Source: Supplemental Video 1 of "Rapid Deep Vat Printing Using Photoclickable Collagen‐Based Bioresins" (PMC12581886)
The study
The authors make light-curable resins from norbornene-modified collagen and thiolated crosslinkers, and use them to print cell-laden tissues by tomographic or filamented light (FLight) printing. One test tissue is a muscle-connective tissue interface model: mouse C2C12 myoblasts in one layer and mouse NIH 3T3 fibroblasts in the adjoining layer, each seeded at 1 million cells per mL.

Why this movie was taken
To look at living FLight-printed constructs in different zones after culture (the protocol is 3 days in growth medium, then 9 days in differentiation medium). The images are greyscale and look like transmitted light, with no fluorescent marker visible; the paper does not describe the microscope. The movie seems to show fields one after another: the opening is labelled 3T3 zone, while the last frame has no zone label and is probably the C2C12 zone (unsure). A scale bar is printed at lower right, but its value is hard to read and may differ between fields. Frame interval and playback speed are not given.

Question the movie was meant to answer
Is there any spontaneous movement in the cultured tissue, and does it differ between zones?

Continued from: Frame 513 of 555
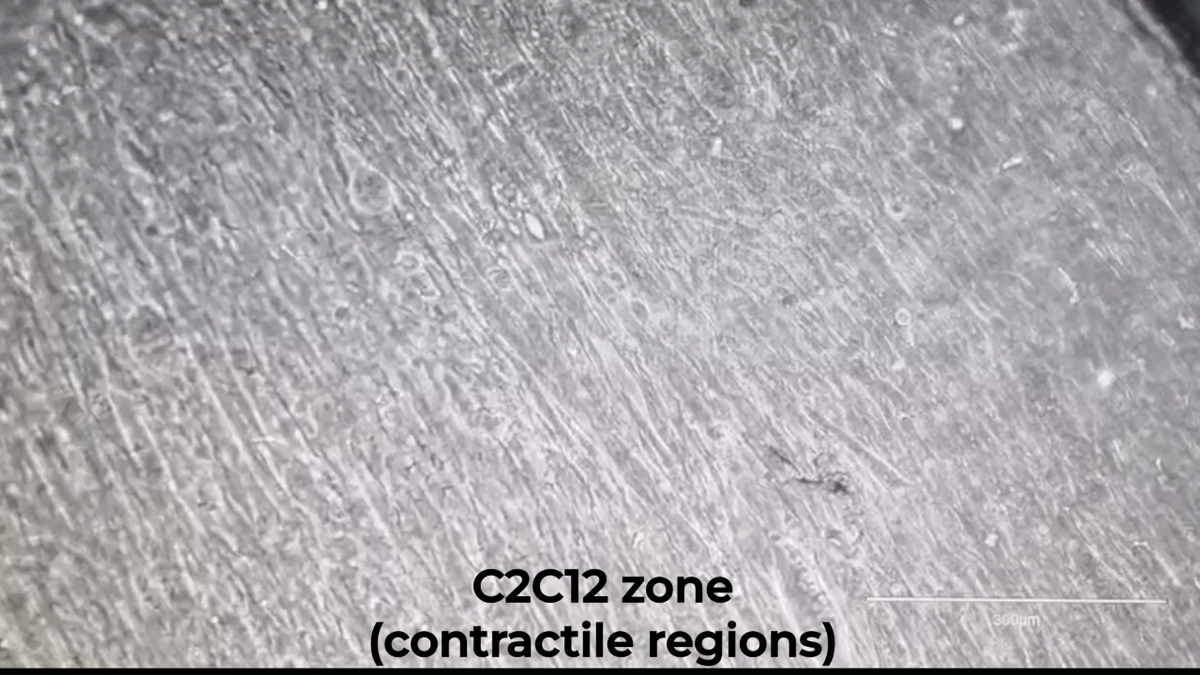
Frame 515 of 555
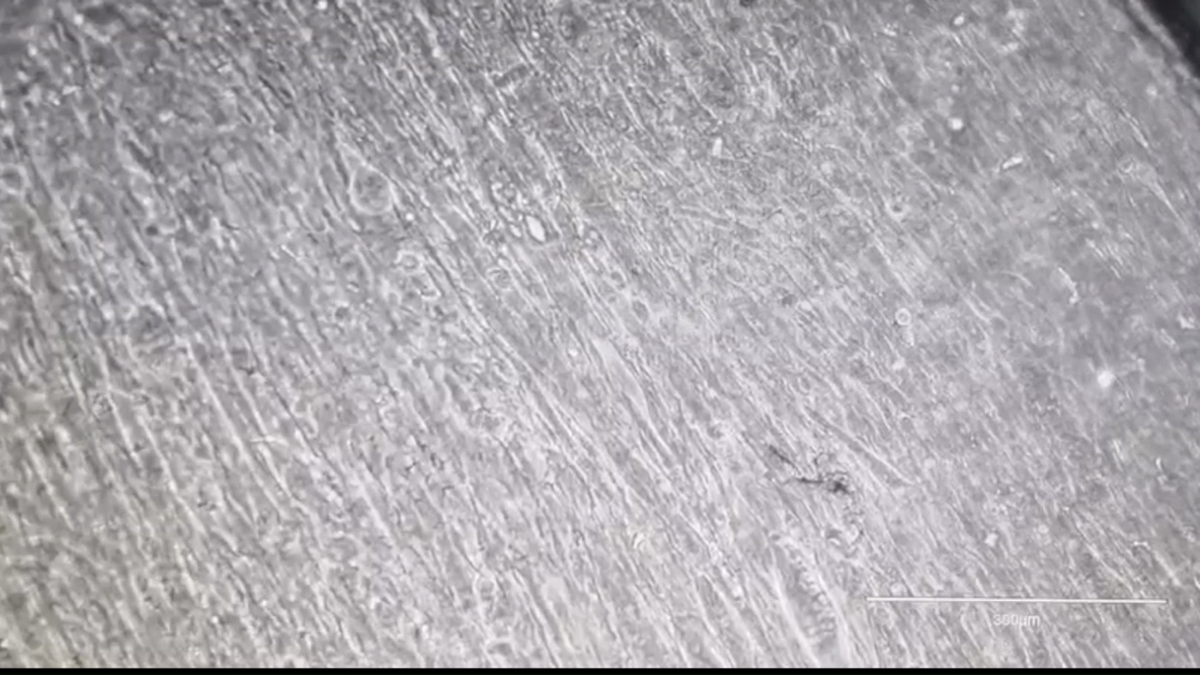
These two frame steps catch the two bands in opposite phases. The second band, fully shortened at frame 513, lets go almost at once, and the bright oval cell swings back about 2 µm. The first band does the reverse: it has just begun to shorten, and its middle part travels about 2 µm farther along the grain by frame 515, near the peak of its pulse. One relaxes while its neighbour contracts, so the two cannot be moved by the stage, the camera or one common signal; they are independent contractile units. The pear-shaped cell, outside both bands, moves by less than about half a micrometre.

The zone caption has gone, but the same landmarks show that this is still C2C12 tissue. The uncovered strip holds more long, slender profiles on the same tilt, with an oval cell among them, so the alignment continues there, as expected if filaments guided the cells. A ribbed band near the dark mark is also clearer. If the bar is 300 µm, its ribs lie about 13 µm apart, too coarse for sarcomeres, so a gel fold or flaw is likelier than striated muscle.

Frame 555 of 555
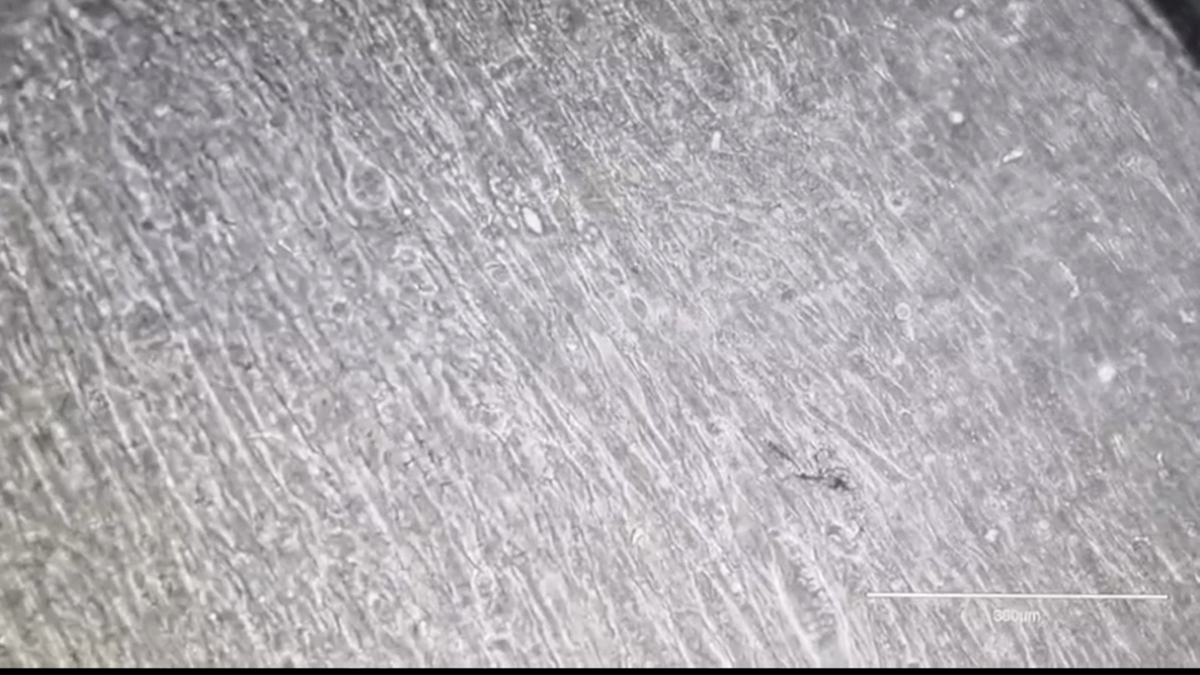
The muscle layer is still beating when the movie ends. The first band releases from its pulse at frame 515 and shortens again at about frames 531 and 548; the second fires at about frames 523, 534 and 546. Their pulses drift in and out of step, nearly together at the last pair, so each still keeps its own rhythm. The bright oval cell rides with the second band and the dark mark with the first, while the pear-shaped cell stays almost still. In the last four frames everything shifts by about a fiftieth of the scale bar, but the printed scale bar moves the same way by a comparable amount, so the recorded view moved and this is not contraction.

Near the construct's edge, a cell with a broad body and a long tapering tail keeps its shape, its tail lying along the shared grain. It is probably a spread, polarised cell, perhaps an unfused myoblast.

The C2C12 zone thus has local, repeated, spontaneous twitches in two narrow bands, which supports the caption's plural "contractile regions". Most of the aligned tissue around them never twitches visibly, so alignment alone does not make a profile contractile.

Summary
The construct places fibroblasts, which pull slowly on matrix, beside myoblasts that can fuse into myotubes and twitch once sarcomeres and calcium release mature. From frame 1 to about 198, tissue captioned 3T3 slides through view as one block, carried by the stage or construct. Early fields mix slender fibroblasts with pockets of rounded cells; later, slender profiles are denser and share a tilt, probably guided by printed filaments. At rest, a narrow strip beside a dark mark jumps about 1 µm along the grain at frames 207 and 219 and slips back, while the field around it stays still. After a move the C2C12 caption appears at frame 245, with the same dark mark in view. There a band about 600 µm long that ends at the mark shortens by nearly 4 µm over 230 µm, close to 2%, about every 12 to 20 frames until the end. A second band beside it starts at frame 408 and speeds up from gaps of 30 frames to about 10. The two keep separate rhythms. Sizes assume the scale bar reads 300 µm.

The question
Yes, there is spontaneous movement, and it differs between zones. In the C2C12 field two bands twitch repeatedly: parts of each move toward each other along the grain in two or three frames, then release more slowly, while cells outside them hold to within about half a micrometre. Drift, camera motion and compression cannot produce converging, local pulses with two independent rhythms, and non-muscle actomyosin would be too slow if playback is near real time. Working sarcomeres are therefore very likely, though not seen. No stimulus is described, and unequal timing argues against pacing. The fibroblast result is weaker. No twitch was found in tissue captioned 3T3 away from the strip, but transport hides small movements through most of it, and the one long rest lies beside the contracting muscle. Two pulses appear there, the first while the 3T3 caption is still shown. Beat rate in seconds is unknown because playback speed is not given.

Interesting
1. The dark mark and the twitching strip lie in both fields, about 1.3 scale bars apart in the view, so the captions overlap in tissue. A myotube may cross the muscle–fibroblast interface, or the caption may be approximate. The pulses are fairly certain, the crossing a guess. Label the two lines differently before printing, then map myosin heavy chain across the interface.

2. The second band begins while the whole view is being jostled sideways, and its gaps shrink from 30 to 19, 14, 12 and 9 frames. Stretch may have triggered a quiet myotube, which then warmed up; chance is possible from one case. Apply small, timed stage taps or stretch while imaging calcium, with and without a blocker of stretch-activated channels.

3. Only two bands beat among many aligned profiles, with rounded, pear-shaped and tailed cells between them. The rest may be unfused, immature, silent or simply gel filaments. In other work C2C12 myotubes on soft gelatin began strong spontaneous contraction after about 10 days of differentiation (PMC7411013), close to the 9 days used here, so some may be on the verge. Confidence is moderate. Stain nuclei, myosin heavy chain and α-actinin, then pace electrically to see which quiet profiles can be recruited.

